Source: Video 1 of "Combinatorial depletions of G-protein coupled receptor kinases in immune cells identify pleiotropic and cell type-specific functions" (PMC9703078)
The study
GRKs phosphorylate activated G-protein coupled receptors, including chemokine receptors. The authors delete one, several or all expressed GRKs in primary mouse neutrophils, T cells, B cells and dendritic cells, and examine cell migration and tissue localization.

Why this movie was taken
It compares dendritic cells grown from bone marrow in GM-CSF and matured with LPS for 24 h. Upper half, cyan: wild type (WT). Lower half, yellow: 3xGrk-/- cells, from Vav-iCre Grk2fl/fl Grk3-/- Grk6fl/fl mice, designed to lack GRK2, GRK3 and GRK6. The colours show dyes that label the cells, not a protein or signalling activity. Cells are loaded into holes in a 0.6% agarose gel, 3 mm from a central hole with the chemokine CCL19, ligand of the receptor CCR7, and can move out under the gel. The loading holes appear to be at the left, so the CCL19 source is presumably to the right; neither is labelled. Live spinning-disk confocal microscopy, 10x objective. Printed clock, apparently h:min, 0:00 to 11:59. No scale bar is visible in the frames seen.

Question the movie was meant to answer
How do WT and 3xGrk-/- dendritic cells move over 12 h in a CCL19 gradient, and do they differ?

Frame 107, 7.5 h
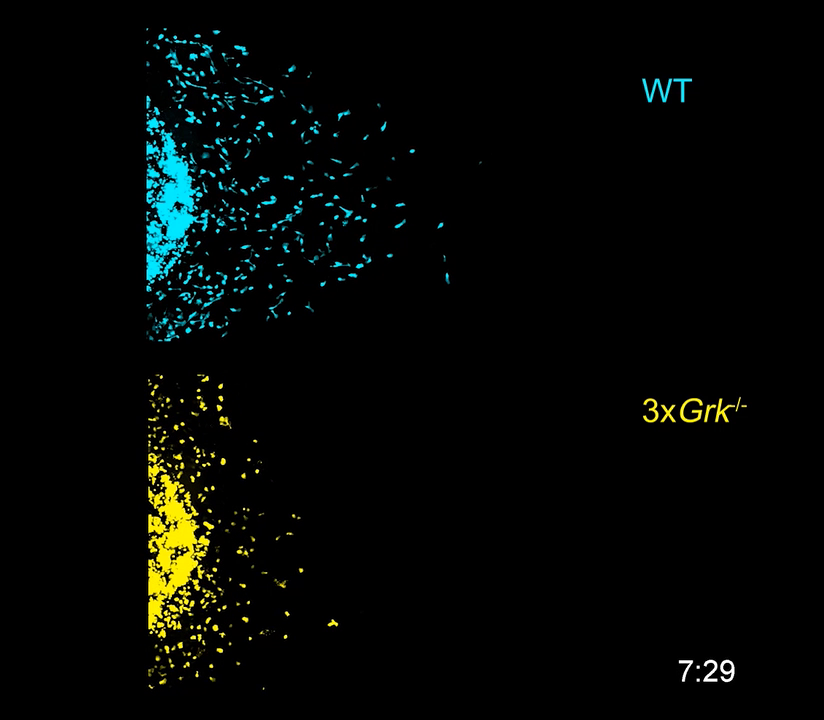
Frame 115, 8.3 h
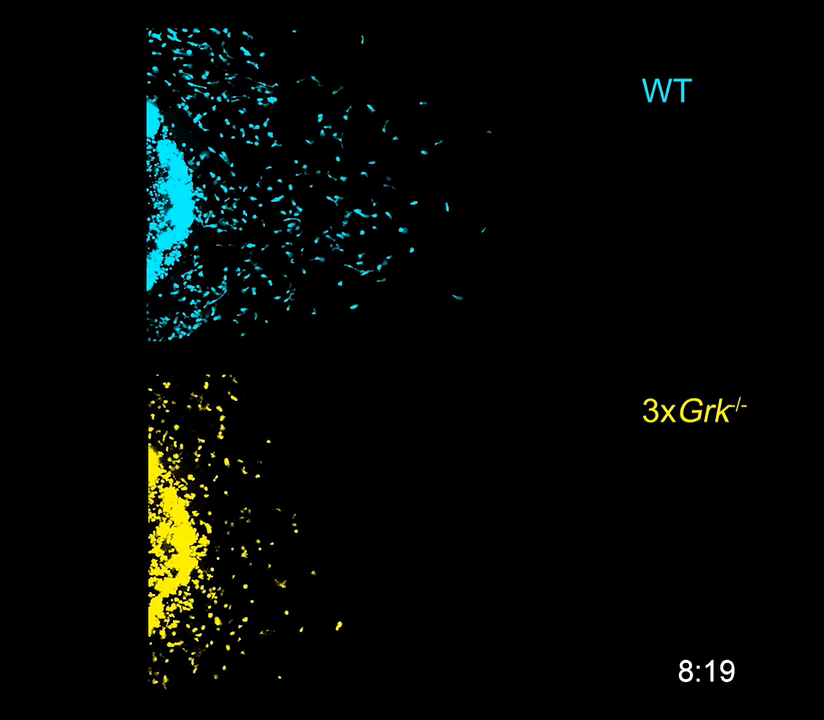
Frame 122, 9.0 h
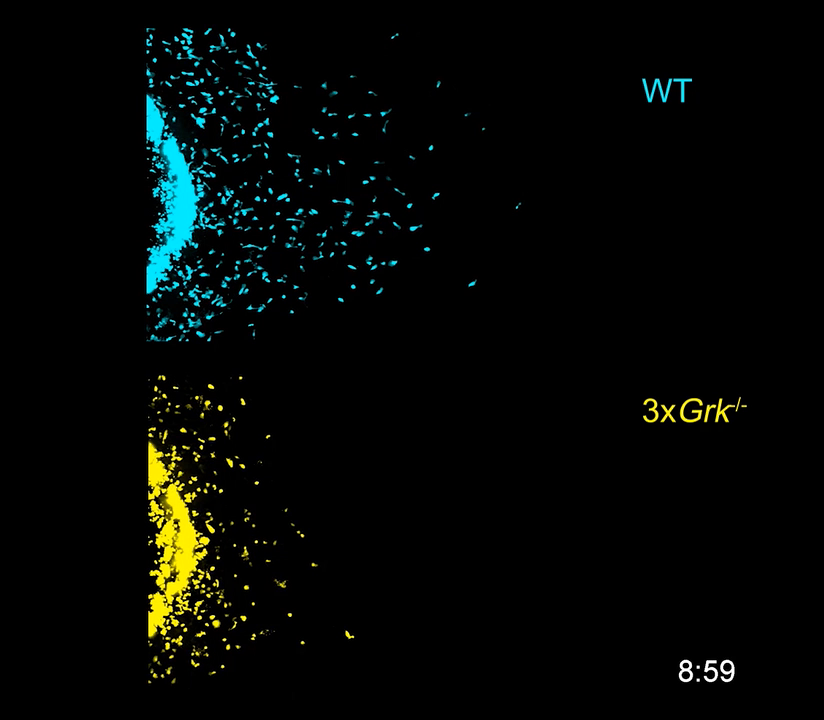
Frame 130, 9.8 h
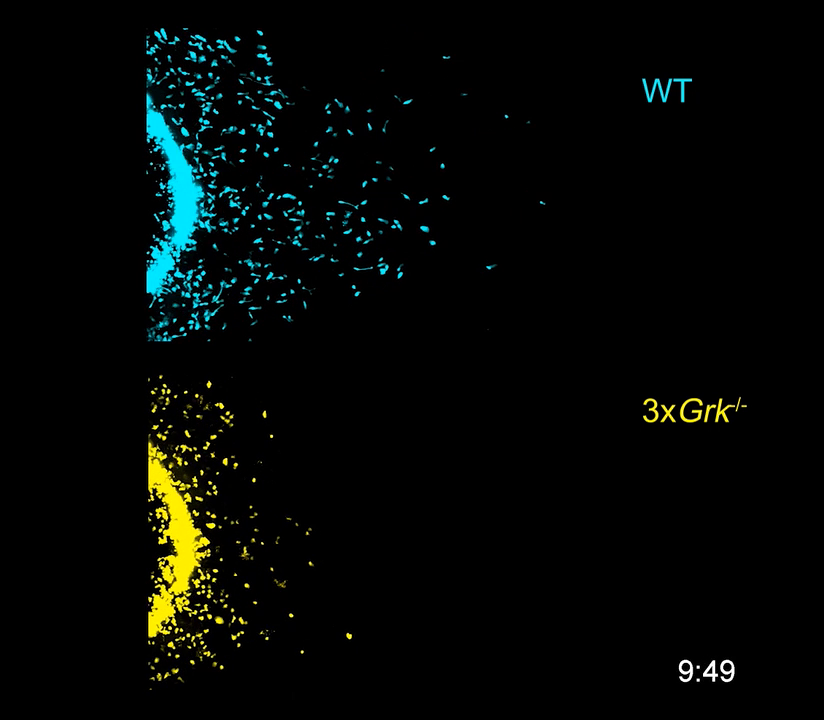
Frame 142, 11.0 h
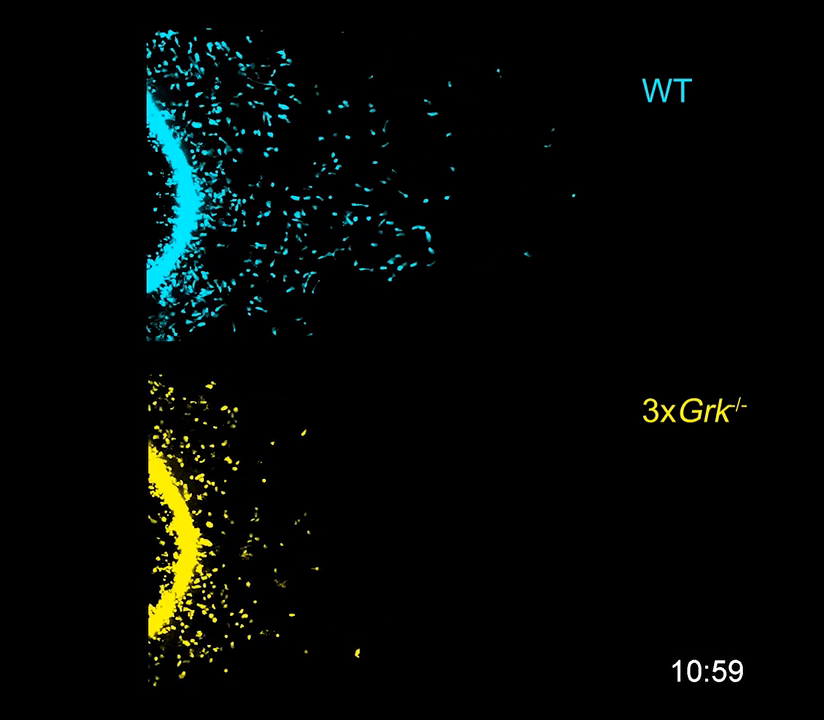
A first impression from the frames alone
Packed cells of both genotypes clear the hole and form a rim band, with the mutants about an hour behind WT. Seen: for about 7 h the packed cells stay spread through the hole. Then they close into a sheet (about 7:50), leave the inner side and end as a solid crescent along the rim. WT has a clear crescent by about 8:30-9:00, the mutants only by about 9:50-10:10. Inference: if both genotypes share the hole, as the matching clumps suggest, a purely passive sweep or complete dye crossover should move both at the same time. The lag therefore hints at active movement that is slower in mutants. It would mean cells without the three GRKs can still sense a direction, yet fail mainly once confined under agarose. The late start may mark the time when a usable CCL19 gradient reaches the hole, or when the cells have made one by consuming CCL19. Neither was measured.

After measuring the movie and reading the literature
Mixed immune cells crowd the loading hole's rim
In one loading hole, normal dendritic cells and cells lacking three GRKs began moving to the visible rim together at about 7 hours and packed into one band, but the mutants cleared the space behind it roughly half an hour to an hour later, for reasons the movie cannot show.

Dendritic cells must leave a pool of fluid and squeeze under agarose before they can follow CCL19. The reader noticed that those still in the pool later gather at its wall, and that mutants are late. First, what is missing: this is one hole, with no CCL19-free control, no beads and no view of the far wall. Cause and direction are therefore untested.

The two panels show one hole. Panel borders fix their offset; clumps inside coincide while single cells outside avoid each other. Figure 4I overlays the two colours, and Figure 1B draws both genotypes in one hole.

The rim band is real. By 12 h the 5-15 px behind the rim is full and deeper zones are nearly empty. Only 48 px of a 122 px radius is visible.

The lag splits in two. The start is shared: deep occupancy rises together, best at zero lag, and mutants start later in 5 of 8 sectors but earlier in 3. Flow toward the rim jumps in both at 7 h. The clearing is later in mutants, by 0.71 h in 8 of 8 sectors at equal thresholds, and survives misregistration. Against this, strongly unequal thresholds shrink it to 0.08-0.15 h, with mutants later in only 5-6 of 8 sectors, and rim filling gives no consistent order. "About an hour" is an upper figure.

Does this show slower active movement? Only partly. A sweep acting equally on all cells does not explain the trailing mutants, but a sweep plus different sticking would. The band is no thicker on the source side, and flow direction is ambiguous. The paper measured equal track speeds under the gel, which argues against general slowness. It also found more macrophage-like cells that do not migrate to CCL19, and lower CCR7 on the remaining DCs, enough for a trailing fraction. That mutants sense direction inside the hole is not shown.

WT cells just outside the rim rise from 19 to 42 after the band forms, mutants from 21 to 28. Haze and merging make this tentative; it agrees with the paper's finding that fewer mutants leave.

The nearest work I opened shows DCs consuming CCL19 and moving with a second cell type, with weak responders lagging; waiting times before a wave leaves a well are also known. I found no report of timing inside the hole. What remains is a modest detail of a known defect.

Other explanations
1. Passive sweep (convection, meniscus or tilt) acting on all cells, with genotype differences only in sticking. For: abrupt synchronous onset, correlated local flow (radial r 0.70 at 7-8 h against 0.20 shuffled, but 0.25 against 0.05 at 8-9 h; only about 0.2 by block matching, and -0.24 at 8-9 h), even band thickness. Overlapping clumps would by themselves raise that correlation. Against: nothing decisive; beads needed. About 35%.
2. CCL19 arriving late, or self-made gradient moving the population as a wave. For: such waits are known. Against: cells leave within 0.5-1 h of the start, and no chemokine was measured. About 10%, a sub-case of an active move.
3. Display or saturation artefact for the lag only. For: falls to 0.08-0.15 h with extreme unequal thresholds. Against: single-cell brightness is similar; registration robust; hole edge moves no more than 3 px. About 10-15% for the lag, under 5% for the band; it can coexist with the readings above.
4. Dye crossover within the saturated band. Against: single cells exclude each other and trailing edges differ. Not excluded in the band itself. Under 5%.

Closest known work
Nearest: PMC12403085 (passages read): mixed DCs, which consume CCL19, and T cells move together, and a weaker responder lags; under-agarose profiles with a reservoir decay monotonically. Same: mixed populations, CCL19, lagging weak responder. Differs: channels or under the gel, no GRK mutants, nothing inside the loading hole in what I read.
PMC9703078 (source, opened): same movie; reports the defect and its likely cause, shows the band unremarked.
PMC4794234 (passages read): Dictyostelium in an under-agarose well clear attractant and then leave as a wave; saturation delays it. Differs: uniform folate, one cell type, outside the well.
PMC13061319 (passages read): macrophages first clear C5a from their well. Differs in cell, ligand, chamber.
PMC8033042 (passages read): human DCs under agar, very little migration without CCL19; no rim band in those passages.
PMC9234131 (passages read): CCL19 gradient in collagen stable in 2-3 h.
Left as new: only the timing inside one hole, shared start and later mutant clearing.

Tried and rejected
Block matching for separate flows: pairwise radial r only about 0.2 and -0.24 at 8-9 h. Rim filling as lag measure: order changes with the level chosen. Outside occupancy as exit measure: inflated by WT haze; plain object counts fell in WT through merging, so top-hat counts were used. Pattern persistence did not separate genotypes. Band thickness by angle showed no source-side excess, and the radial-or-rightward flow test was ambiguous. Single-cell tracking and depth inside the saturated band cannot be resolved.

